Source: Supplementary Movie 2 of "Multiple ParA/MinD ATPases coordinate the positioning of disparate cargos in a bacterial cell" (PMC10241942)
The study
The authors work with Halothiobacillus neapolitanus, a slow-growing, rod-shaped, sulfur-oxidizing bacterium (doubling time about 6 h) that encodes seven putative ParA/MinD-family ATPases. They delete these genes one at a time and film the cells to test what each ATPase does.

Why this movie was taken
It is part of the test of one of these genes, Hn1364. Three panels are stacked under the heading "Divisome" (the cell division machinery): A, wild type; B and C, two examples of the deletion mutant ΔHn1364. Only phase contrast is shown, coloured blue, to show the cell perimeter; cells look dark on a blue background, and there is no fluorescent marker. Cells grow on agarose pads at 30 °C in 5% CO2; the methods give one frame per 2.5–5 min for such films. Each panel has its own clock (h:min), starting at 00:00 and ending at 11:00 (A), 06:00 (B) and 22:40 (C). A and B are sped up about 2,400 times, C about 19,000 times. Arrows added by the authors mark division sites. Each panel has a scale bar; its length is not stated for this movie.

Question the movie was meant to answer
Does deleting Hn1364 affect cell division, and if so, how?

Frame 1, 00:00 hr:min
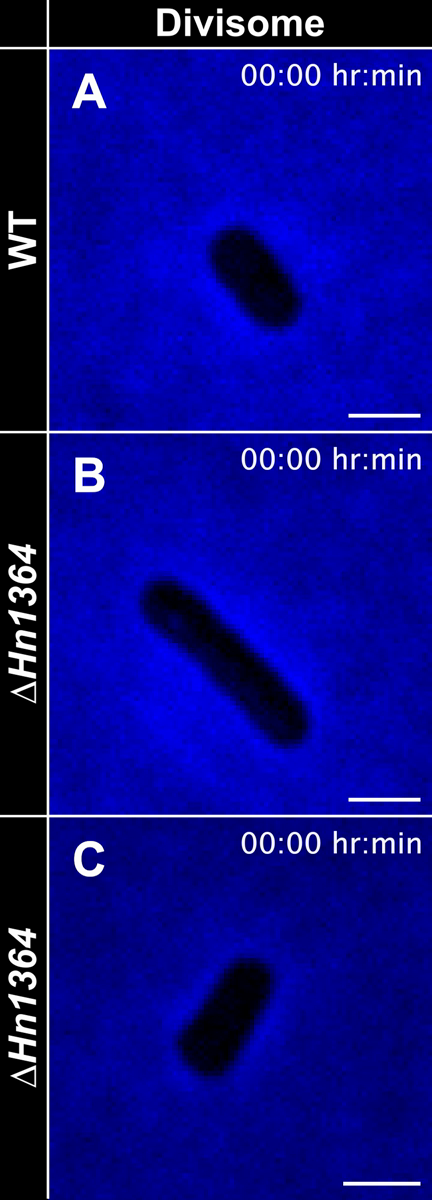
Each panel follows a single Halothiobacillus rod that must elongate, copy and separate its chromosome, and then split. In well-studied rods such as E. coli, FtsZ polymerises into a ring on the inner membrane and recruits the divisome, which builds the septal wall that pinches the cell in two. Placement matters as much as assembly. There, MinD, a membrane-binding ATPase, works with MinC to block FtsZ near the poles, leaving midcell as the permitted site, while relatives such as ParA segregate chromosomes or position other cargo. Deleting Hn1364 asks which of these jobs it does. If it is MinD-like, septa should form off-centre, producing small, probably DNA-free minicells and over-long cells; if it serves another cargo, division should stay near midcell.

At the start, none of the three cells shows a clear constriction, though phase contrast would not reveal an FtsZ ring already assembled. The wild-type cell is a short, evenly wide rod. One mutant is about twice as long and a little slimmer, so it has kept elongating without completing division, or is simply late in its cycle. It is already slightly narrower, by roughly a seventh, a little over a third of the way from one pole, perhaps the earliest sign of septation. The other mutant is only slightly longer than wild type, so length alone does not yet establish a defect, but one of its ends is distinctly wider than the other.

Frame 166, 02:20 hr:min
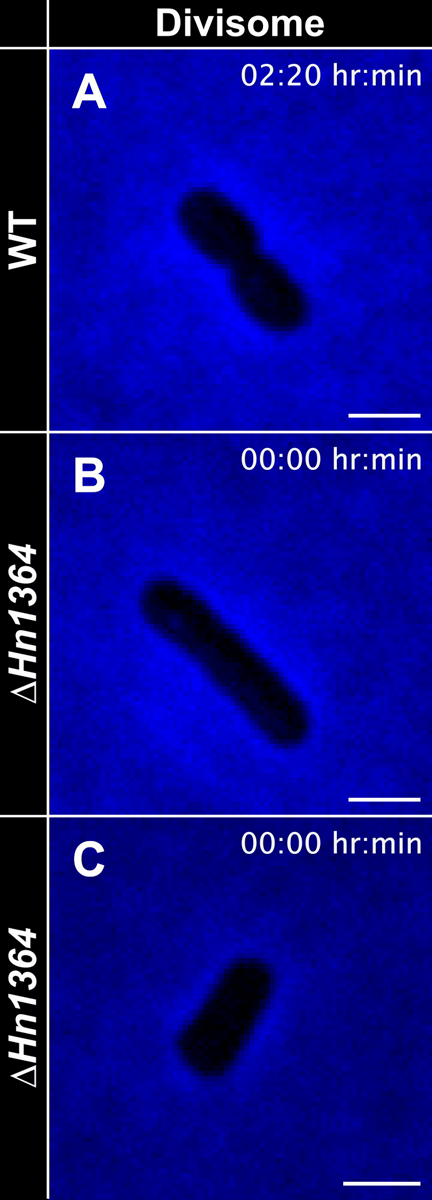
The wild-type cell is dividing at its middle, which sets the standard for the mutants. It elongates first without narrowing, then a shallow waist appears by about 01:10 and deepens into a sharp cleft by 01:45, the site the authors mark. By 02:20 the cell is roughly half as long again as at the start, and two nearly equal halves meet at a narrow neck. Phase contrast cannot show whether their cytoplasms are already sealed off. Underneath, an FtsZ ring is probably directing septal wall synthesis inward while each half keeps growing. Equal halves imply that something located midcell accurately, as Min systems do in other rods, though this cell alone cannot say what.

The mutant clocks stay at 00:00, so their stillness is not arrest. Still, the wild type began constricting while much shorter than the long mutant, which has at most a faint narrowing. That makes "simply late in its cycle" a weaker explanation and delayed or failed division more likely there.

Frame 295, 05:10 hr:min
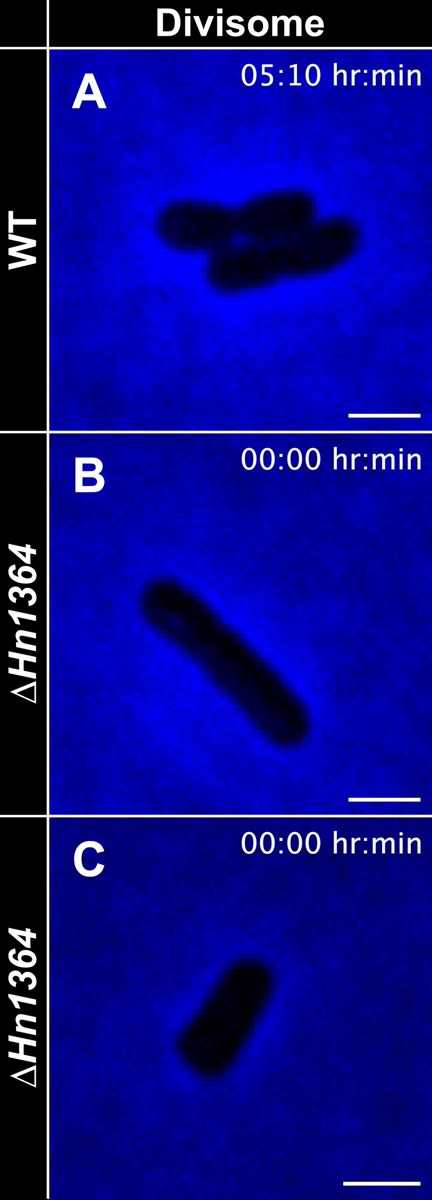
The wild-type cell finishes dividing, and its daughters begin a second round. At 02:45 a thin neck still holds the halves end to end. By 03:15 they have pivoted out of line, touching only near their new poles, and by 04:15 they lie side by side. A rod with a continuous wall could not fold this way, so the septal wall has largely or fully split, probably through peptidoglycan hydrolases such as the amidases known from E. coli. Growth against the agarose and adhesion between the sisters may drive the sliding.

The pair grows by nearly 40% in area between pivoting and 05:10. One daughter has a shallow waist at 04:40 and a clear midcell constriction by 05:10; its sister shows only a slight indentation near its middle, so it follows slightly behind. Repeating a central cut about 3.5 h after the first began strengthens the case for reliable midcell placement in wild type. The mutant clocks have not started, so those cells add nothing yet.

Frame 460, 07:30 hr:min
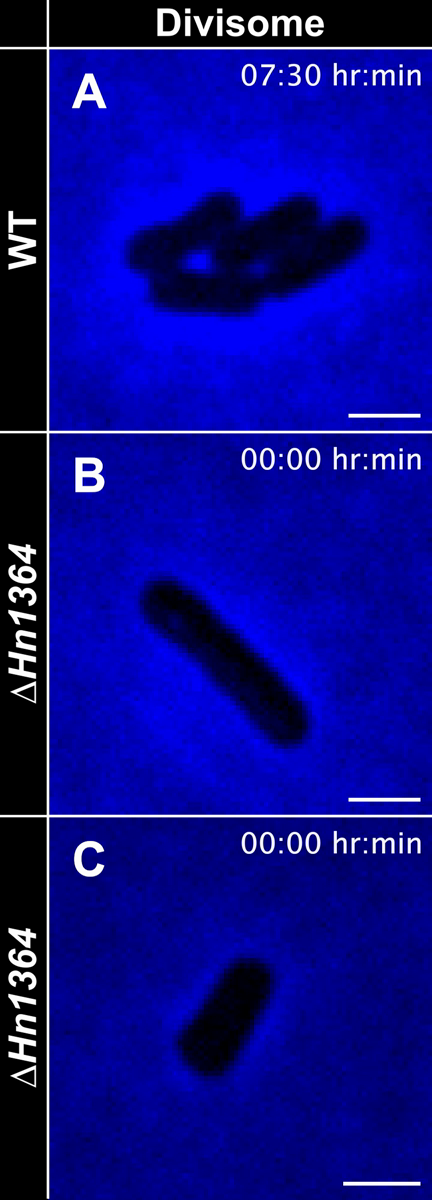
Both wild-type daughters complete their second division almost together, giving four similar-sized cells. The authors mark both midcells at 05:10, and within ten minutes both rods are clearly cleft there. One pair has already broken out of line, its outer cell swinging steeply within half an hour, so the septal wall joining that pair has probably been largely cut. The other pair still lies end to end and kinks more gradually, so its separation is harder to time.

The group grows by roughly 40% in area by 07:30. The swung cell turns back toward its relatives and, from about 07:15–07:20, shows a dent near its middle, possibly the start of its next constriction or just bending under its neighbours' push; the other three show no clear new waist. Growth against neighbours and the agarose, plus adhesion, probably packs the group around a small gap.

Three near-central cuts and no minicell make accurate placement in wild type more convincing. The mutant clocks remain at 00:00.

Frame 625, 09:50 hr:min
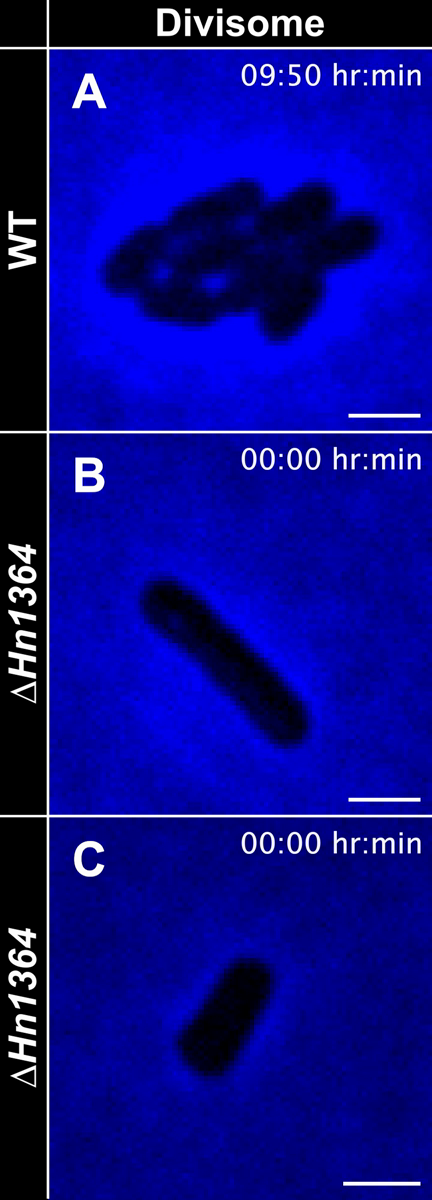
All four wild-type cells enter a third round of division, and the pair I could not time has now clearly come apart. Between 07:30 and 08:05 its outer cell pivots steeply away from its sister, opening a gap, so the septal wall between them was probably largely cut by then. The lag after constriction suggests that sisters can stay joined or stuck together well after the septum forms.

The authors mark a site near the middle of each cell at 08:45. The pivoted cell shows the result best: by 09:15 its halves fold into a sharp angle, suggesting quick wall splitting there. Elsewhere the daughters press together, so I cannot confirm eight separate cells by 09:50.

The marked rounds, near 01:45, 05:10 and 08:45, are about 3.5 h apart, faster than the quoted 6 h doubling time. Still no minicell or filament is evident, supporting regular division in wild type. The mutant clocks remain at 00:00.

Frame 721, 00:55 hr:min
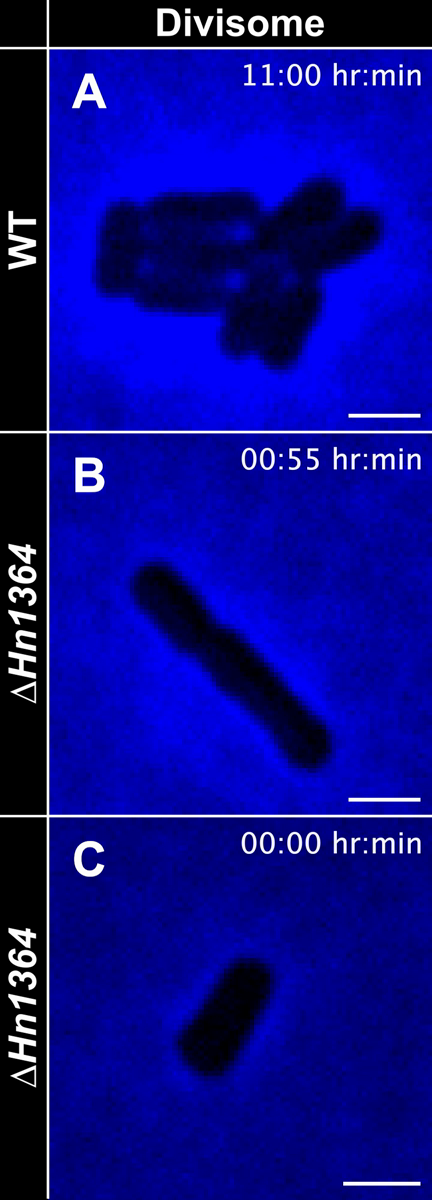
The long mutant cell constricts, but away from its middle. Once its clock starts, it lengthens by roughly a quarter in 55 min, at least as fast as the wild-type cell did at first, so losing Hn1364 has not stopped growth. Its faint starting narrowing becomes a definite waist by 00:10–00:20 and stays about 37% of the way from one pole, where the cell is now visibly stepped. A second, broader narrowing develops about three-quarters along and by 00:55 is as slim as the first, so more than one site may be preparing to divide, although local thinning of newly made sidewall could look similar. This makes complete loss of divisome function unlikely: FtsZ and septal synthesis are probably working there. The off-centre position points to faulty placement, as expected if Hn1364 is MinD-like, although an uneven chromosome layout could also shift the site. Neither site has yet cut through.

Before its clock stops at 11:00, the wild-type group loosens into side-by-side and splayed daughters, with one swung crosswise at the end. This fits eight cells of similar size and supports the third round I could not confirm. The second mutant has not started.

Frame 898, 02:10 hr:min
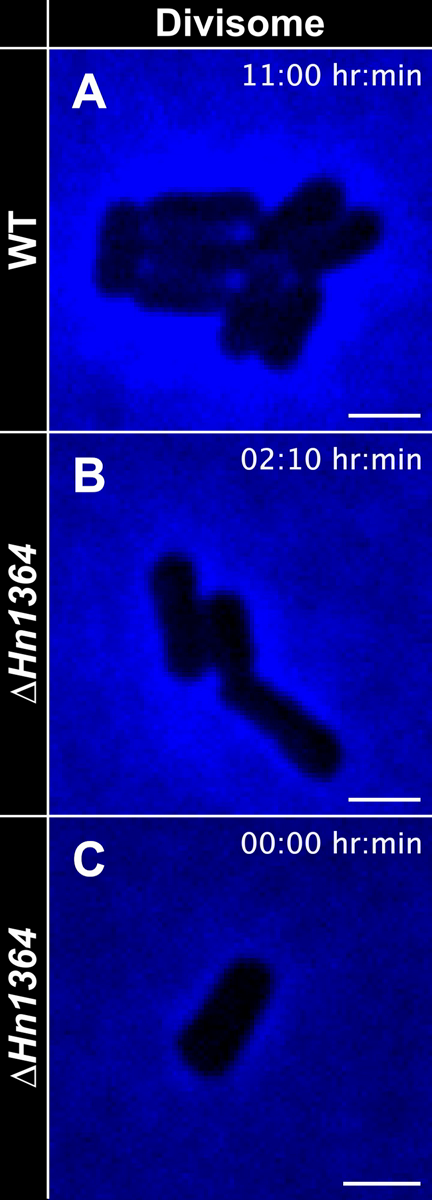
The long mutant cell cuts itself twice, so ΔHn1364 keeps a working divisome and can separate daughters, but its cuts are unevenly placed. The authors mark the first off-centre site at 01:00. By 01:10 the two parts are already out of line, and by 01:30 the shorter daughter has begun to slide alongside the longer one, so the septal wall there has probably been largely split. That takes minutes after the mark, against nearly an hour and a half in the first wild-type round, though later wild-type sisters came apart anywhere from about 20 min to well over 2 h after theirs.

The longer daughter starts to bend by about 01:40, is marked there at 02:05 and is sharply angled by 02:10. The piece nearer the first cut is only about 70% as long as the outer piece, though their complete separation is not yet clear.

Two cuts about an hour apart, against roughly 3.5 h between wild-type rounds, suggest overdue divisions in an over-long cell. Misplaced FtsZ fits this, as in Min mutants elsewhere, but septa placed between several segregated chromosomes could also cut a filament near its thirds. No minicell has appeared; the second mutant has not started.

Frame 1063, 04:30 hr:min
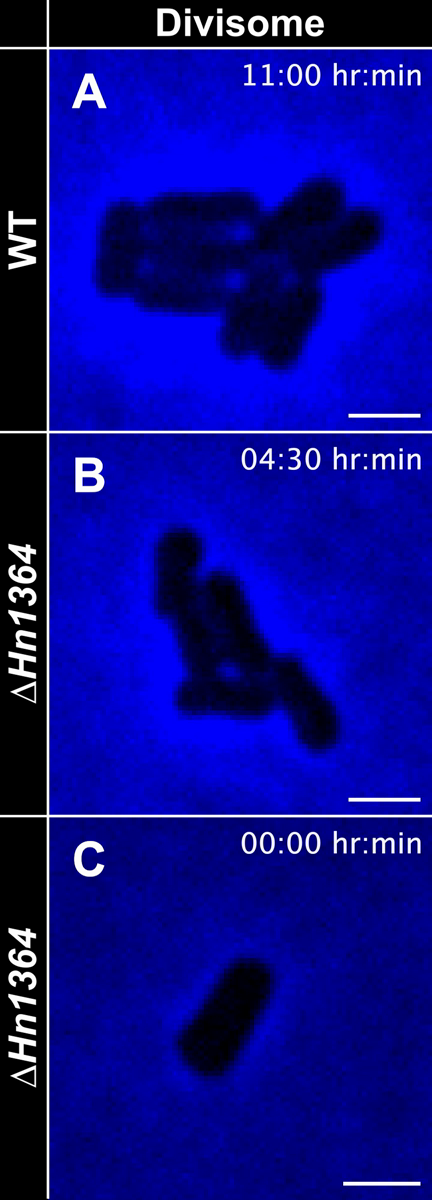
The long mutant's descendants keep dividing, and this time the visible cuts fall close to the middle, so ΔHn1364 does not misplace every septum. The outer cell first swings across the ends of its two relatives by 02:45, confirming that the second cut has largely split. It already bends midway along its length, where the authors mark a division site at 03:30. Its two nearly equal halves break out of line by about 04:10 and fold sharply apart by 04:30, so wall splitting there is probably well advanced. The oldest separated daughter also breaks out of line near its middle between 03:55 and 04:30, suggesting another division. The shorter middle piece lengthens without an evident waist.

These central cuts weaken a simple picture of random placement, but not a MinD-like role. In slow-growing E. coli lacking MinC, about half of divisions are still central, many of the rest fall near quarter or third positions, and only about 7% make minicells, a pattern tied to the nucleoids (PMC4125044). The absence of a minicell among so few cuts is therefore weak evidence. The second mutant has not started.

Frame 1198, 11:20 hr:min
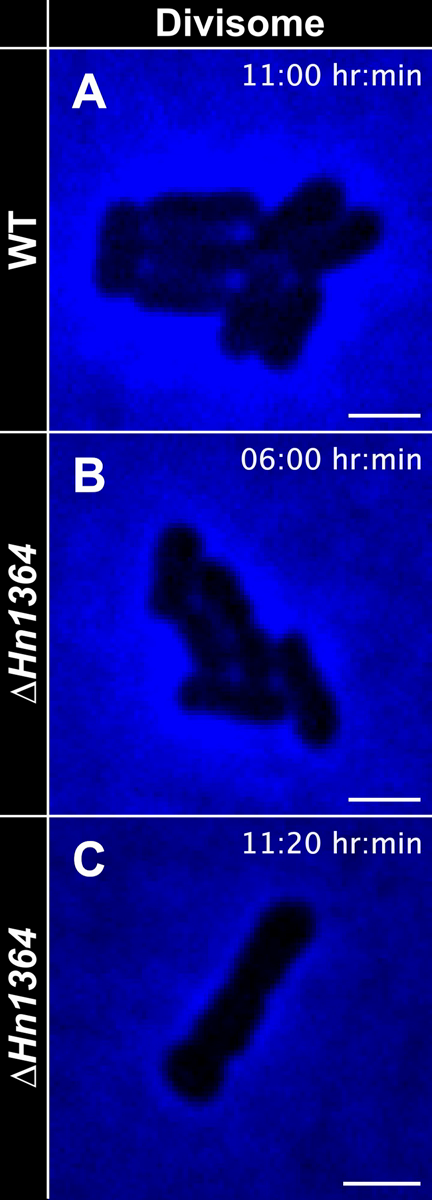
The second ΔHn1364 cell keeps elongating and starts to constrict near its middle, but fails to finish. It lengthens by about a quarter in its first 80 min, as fast as wild type, then progressively slows, reaching roughly 1.8 times its starting length by 11:20. A waist appears within those first 80 min, about 42% of the way from its narrower pole, at about the age when wild type constricts, and then stays near 60–65% of the cell's greatest width for ten hours. Wild type passed through three rounds of division in less time. Septal synthesis probably began close to the right place and stalled. A second notch forms at about 09:00–10:00, roughly a quarter of the length from the wider pole. That pole was already this wide at the start; it has kept its width while the rest slimmed, so it may be old polar wall beside thinner new sidewall. The later notch could still be a second FtsZ site, as happens when Min-like control is lost, but general ill health is also possible. The polar piece would be the first minicell candidate, though a large one, and it has not separated.

The first mutant's family ends at 06:00 with the outer cell's halves pivoted further apart, confirming their separation, and with the oldest daughter's halves still offset. The middle piece has kinked along its length since about 05:30, probably beginning to divide too. So the defect varies between cells.

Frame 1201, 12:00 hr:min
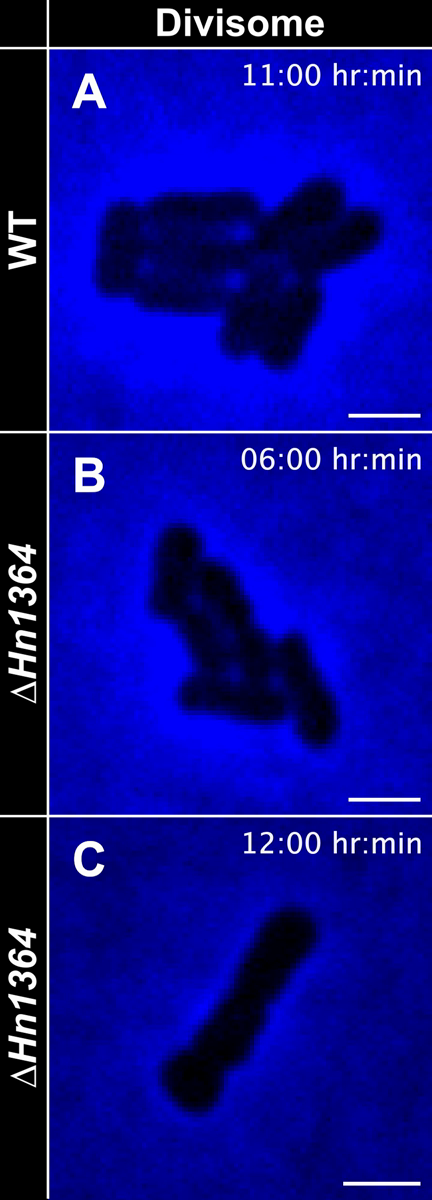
The second ΔHn1364 cell shows no clear progress in division over these 40 min. It lengthens by only about 3%, in keeping with its slow recent growth, and neither constriction changes measurably: the notch beside the wide pole stays at about 70% of that pole's width, and the older waist nearer the middle, at about 60%, remains the narrowest place. The polar notch indents both sides and sets off a rounded end piece of slightly under a quarter of the cell, so it could be a real septal site, probably with FtsZ-directed wall synthesis near a pole, but a bulging or thicker old pole would look similar.

Two unfinished sites held together suggest that the cell can start constrictions but not complete them, perhaps because divisome material is shared between them; poor health would do the same. The end piece is still attached, and phase contrast cannot show whether it contains DNA, so it remains only a minicell candidate.

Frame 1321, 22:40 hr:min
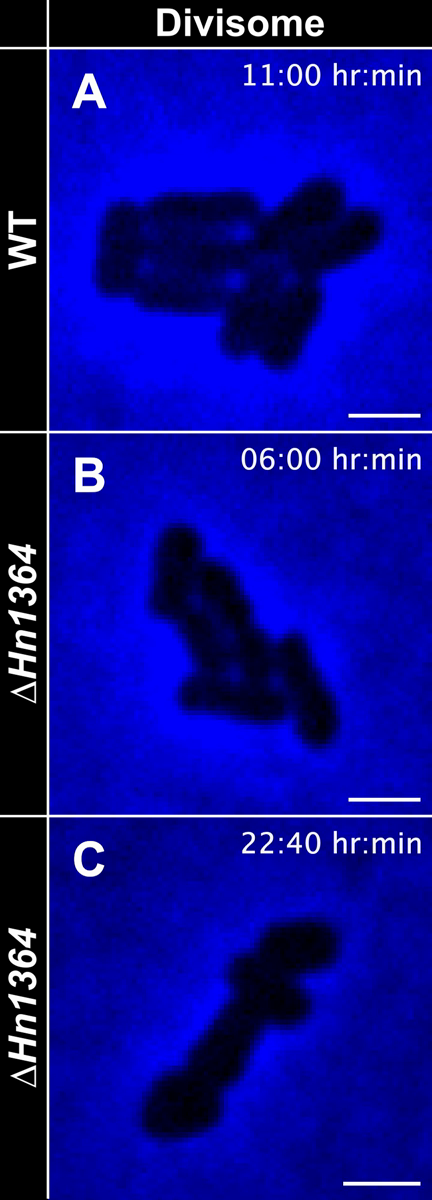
The second ΔHn1364 cell finally divides, so its divisome was delayed rather than dead. It lengthens by about a quarter between 12:00 and 20:40, to 2.3 times its starting length, a slow but continuing growth. A further waist sharpens late, by about 20:00, between the middle and the narrower pole, and the authors mark three sites at 20:40, roughly a quarter, half and three-quarters along. The central site is the old waist, present since the cell's first hours. By 21:20 the segment between the central and new sites has swung crosswise and the far end cell has pivoted, so the septal walls at both have probably largely split within one 40-min step, one after a stall of about 19 h and the other soon after it appeared. The polar notch has not deepened since about 10:00; its end piece has swollen further but remains attached in line at 22:40.

Several sites in one over-long cell suggest FtsZ rings competing or maturing together, as when Min-like control is lost. Their fairly even spacing, however, suggests that another cue, perhaps segregated nucleoids, still guides them; quarter positions are also common in E. coli lacking MinC (PMC4125044). No free, tiny minicell appears. Together, the two mutants point to Hn1364 governing where and when division occurs, consistent with a MinD-like role, but the slow growth leaves poor health contributing here.

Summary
A Halothiobacillus rod elongates, probably assembles an FtsZ ring, builds a septum and splits it to release two daughters. The wild-type cell constricts at its middle from about 01:10 and its daughters have pivoted apart by 03:15. Further near-central rounds are marked near 05:10 and 08:45, about 3.5 h apart, leaving what look like eight similar cells by 11:00. The first ΔHn1364 cell starts about twice as long as wild type and already slightly narrowed off-centre. It first grows at least as fast as wild type, is marked off-centre at 01:00, and its longer daughter is marked unequally at 02:05. A descendant then divides near its middle, marked at 03:30, and others kink near theirs. The second mutant forms a waist not far from its middle by 01:20, but that waist stalls for about 19 h while the cell more than doubles in length and a notch forms beside its wide pole. Three sites are marked at 20:40, and by 21:20 two have visibly come apart, while the wide end stays attached to 22:40. The mutant divisome therefore works, but late or unevenly. FtsZ, Min proteins and DNA are inferred, since none is labelled.

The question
Partly answered. Deleting Hn1364 appears to disturb when and where cells divide without abolishing division. The wild type cuts centrally and regularly (01:45, 05:10, 08:45). The mutants show an over-long cell at 00:00, an off-centre constriction at 00:55, a stalled waist and a polar notch at 11:20, and three sites in one cell at 20:40. This fits a MinD-like role in placing the septum, and the authors' captions call the strain ΔminD. No free minicell is visible and some mutant cuts are central, but this is weak counter-evidence: slow-growing E. coli without MinC divides centrally about half the time, often near thirds or quarters, and makes minicells in only about 7% of divisions (PMC4125044). Two chosen cells cannot give frequencies, and poor health could explain the second cell's delay. Length distributions, complementation and labelled FtsZ would be needed to establish the mechanism.

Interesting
First, the second mutant's three marks lie near its quarter points, and some of the first family's cuts are central. Segregated nucleoids may still guide FtsZ when Hn1364 is missing; in a companion movie of wild-type cells, the chromosome-origin marker ParB settles at the quarter positions before division. I am moderately unsure, with so few cuts. Imaging FtsZ with a DNA stain in ΔHn1364 would show whether rings sit between nucleoids.

Second, the second mutant's central waist appears on time yet takes about 19 h to cut, while a later site cuts within about an hour or two of sharpening. Competing sites may share too little divisome material, or a cell-wide block may have lifted. The timing is clear; its cause is a guess. Time-lapse of labelled FtsZ, with fluorescent D-amino acids to map new wall, would separate a lost ring from an idle one.

Third, one mutant starts at wild-type pace while the other slows strongly after its first hour or two. Failed division may harm growth, or that cell was already unwell; its wide pole, present from the start and swelling late, may be part of this. I cannot separate these. Tracking many cells with a viability dye, including a complemented strain, could.

